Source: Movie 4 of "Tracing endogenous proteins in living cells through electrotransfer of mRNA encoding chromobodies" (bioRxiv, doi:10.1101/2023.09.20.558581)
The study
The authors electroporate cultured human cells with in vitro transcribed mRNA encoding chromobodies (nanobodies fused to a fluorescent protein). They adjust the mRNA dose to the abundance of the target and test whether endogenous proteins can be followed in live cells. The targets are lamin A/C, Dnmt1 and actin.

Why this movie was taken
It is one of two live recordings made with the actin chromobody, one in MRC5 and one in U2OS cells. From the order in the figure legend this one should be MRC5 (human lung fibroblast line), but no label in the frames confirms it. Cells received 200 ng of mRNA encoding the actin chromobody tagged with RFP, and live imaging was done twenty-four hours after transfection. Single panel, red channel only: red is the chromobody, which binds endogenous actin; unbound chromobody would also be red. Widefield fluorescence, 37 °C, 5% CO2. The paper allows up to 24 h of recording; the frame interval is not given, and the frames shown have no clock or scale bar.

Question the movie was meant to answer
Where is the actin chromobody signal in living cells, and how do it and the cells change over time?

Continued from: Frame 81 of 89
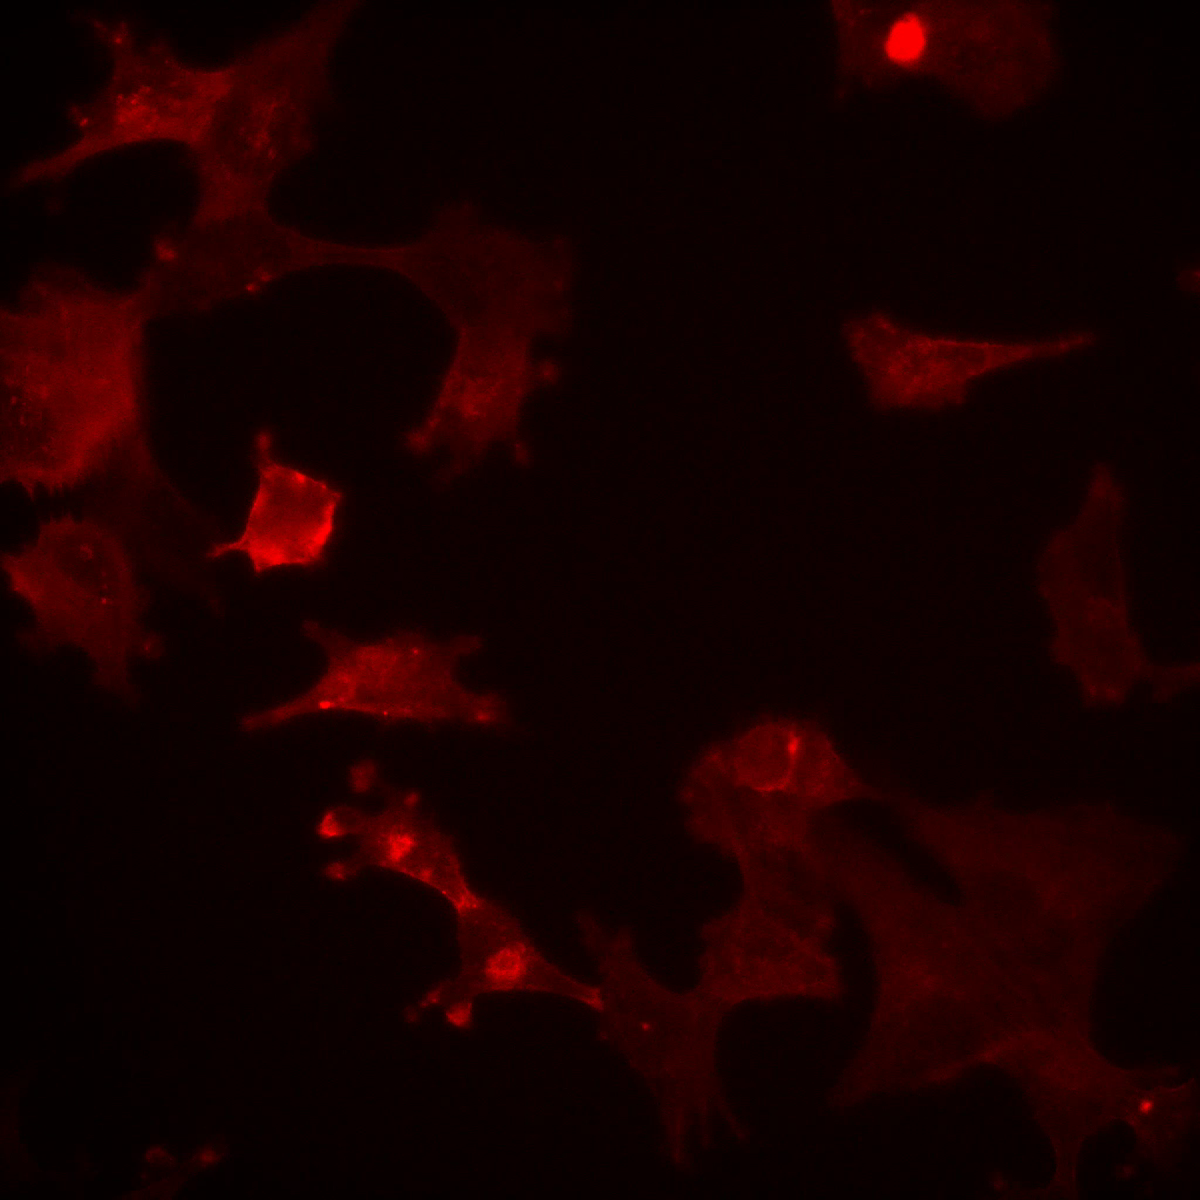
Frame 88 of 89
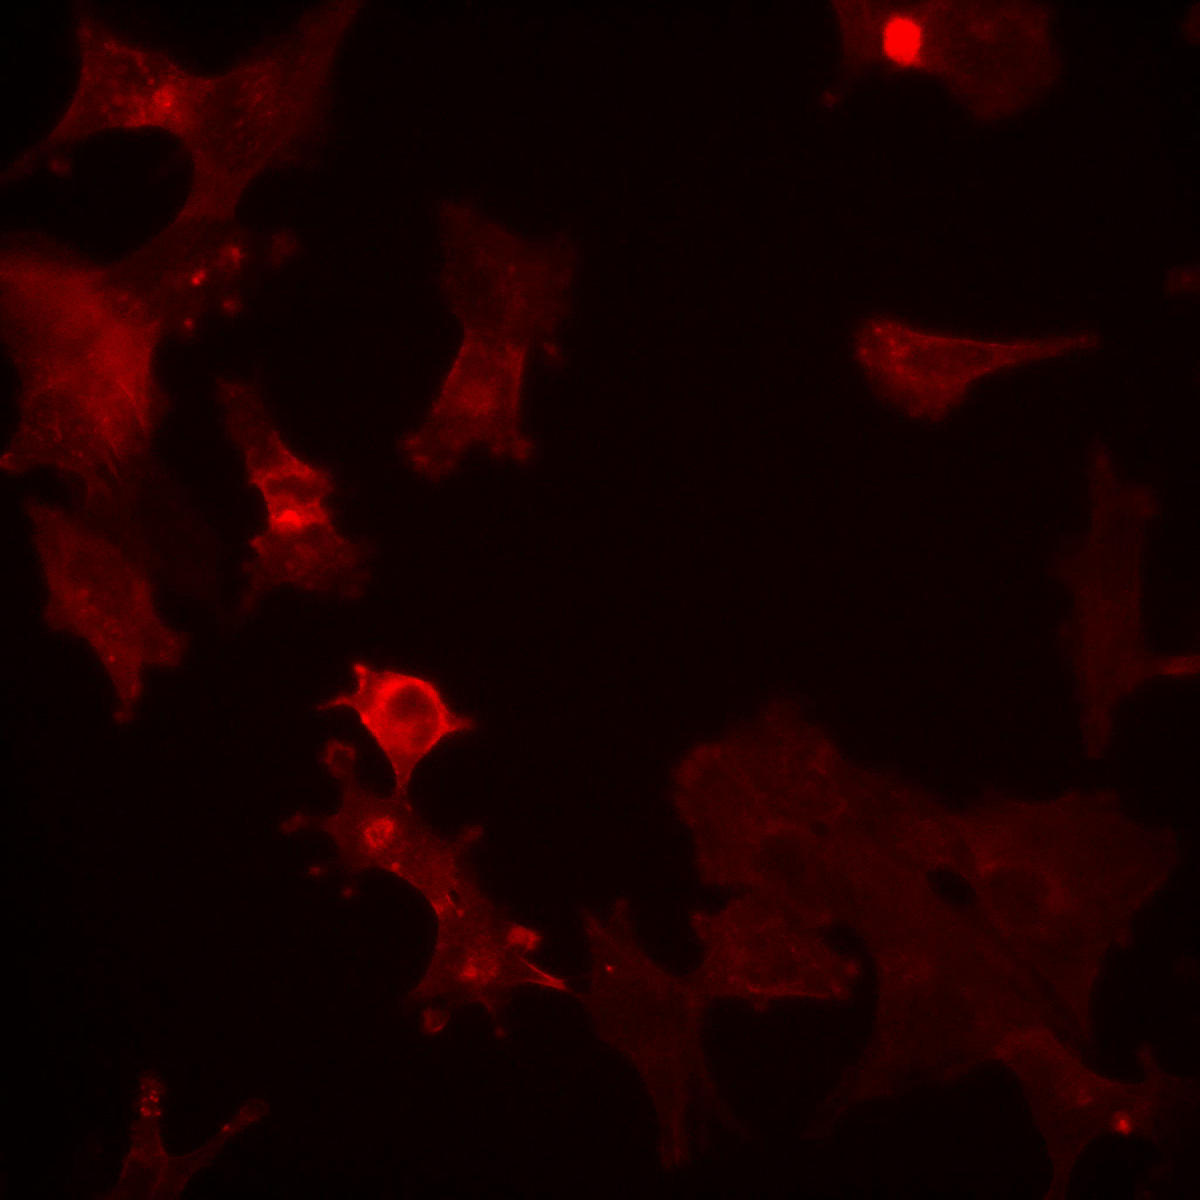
The contracted cell in the left group was entering mitosis, which settles the choice I left open. It loses its last retraction process and becomes a sphere with a dimmer interior, elongates, then furrows in the next frame, as expected when anaphase is followed by actomyosin ring constriction. One frame later both daughters are spreading protrusions away from each other, with chromobody concentrated at their interface, probably in residual ring actin and apposed cortices.

The multipolar cell's former upper neighbour touches one of that cell's daughters, then pulls in its arms and brightens around a clear round area, probably the nucleus. Early mitotic rounding is plausible, but contraction alone could do this.

The upper bridge parts in the last step, yet the cell on its right barely recoils, so it was probably held by its own adhesions. The right-of-centre daughters lose their bright interface as they flatten. Near the movie's end, chromobody still marks cortex, protrusions and division sites, so enough probe remains to follow actin.

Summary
These cells, probably MRC5 fibroblasts, move by pushing out actin protrusions while actomyosin probably tensions their edges and retracts their tails. The actin chromobody reports this at lamellipodia, ruffles, concave edges and contacts. Times are frame numbers, because the interval is unknown; every fifth frame repeats the one before (4, 9, and so on), so the 89 frames hold 71 time points.

Through frames 1–51 the cells repeatedly made, stretched and broke contacts. Released cells often brightened as they contracted and dimmed as they respread, so intensity partly follows cell thickness. Polarity was labile: the star-shaped cell switched its smooth edge to the opposite side by frame 23 and held it to about frame 41.

The same cortex also reorganised for division. Six cells rounded and divided: the compact bright cell (frames 5–10), the lower-right pair (51–61), the multipolar cell (61–72), the right-of-centre cell (72–81) and a left-group cell (81–88). Chromobody marked the rounded cortex in most of them and the daughter interface, probably including ring actin, before the daughters spread apart. By frame 88 many flat cells were dimmer, but mainly because cells covered more area: the covered area rose by nearly half while total signal ended only about 10% below its start.

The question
The movie answers the question partly. Chromobody is diffuse in the cytoplasm and enriched at protrusions, tensed edges and contacts (frames 1, 16), occasional fine bundles (17–26, 41, 88), and the mitotic cortex and division interface (5–10, 51–61, 81–88). Its enrichment moves as cells migrate, contract, divide and respread, which supports live tracking of actin redistribution. In HeLa cells this kind of probe binds actin only transiently, recovering in about 4 s after bleaching, fast enough to follow such changes [PMC4440926].

The movie cannot show that every signal is actin, because unbound probe looks the same and there is no RFP-only or second actin label. The near-constant total argues against large net probe loss, but new translation, cells entering view, display scaling and saturated round cells could hide some. Widefield thickness still dominates local brightness, so brightness does not measure actin amount. The left-group cell shows this: while rounding it halved its area with almost unchanged total signal (frames 80–85). Nor do the frames confirm the cell line or give rates.

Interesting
1. The lower-right pair furrowed in the same frame step (56). They may be sisters with matched cell cycles, but they entered view separately and met around frame 12, so contact does not show kinship. Confidence in the synchrony is high, in kinship low. Longer lineage tracking with a cell-cycle reporter, comparing sisters with unrelated neighbours, would test it.

2. After the multipolar cell divided, both daughters kept compact central signals, at times ring-like (frames 78–88), and daughters of the lower-right pair also showed central spots (63–65). Actin accumulates around centrosomes at mitotic exit in other human cells [PMC6545563]; perinuclear or nuclear actin, or thick cytoplasm, could also do this. Confidence in the cause is low. Confocal imaging with DNA and centrosome markers, phalloidin in fixed daughters and a free-RFP control would separate these.

3. Stress fibres are sparse for spread fibroblasts; a few fine bundles show in the upper left cluster (17–26) and the large left cell (41, 88). The paper's other actin recording, probably of the other cell line, shows prominent parallel bundles, so the probe can label them. These cells may therefore favour ruffles over bundles, although focus, dose and compression could hide thin ones. Confidence in the pattern is moderate, in its cause low. Phalloidin staining of transfected and untransfected cells across mRNA doses would test this.

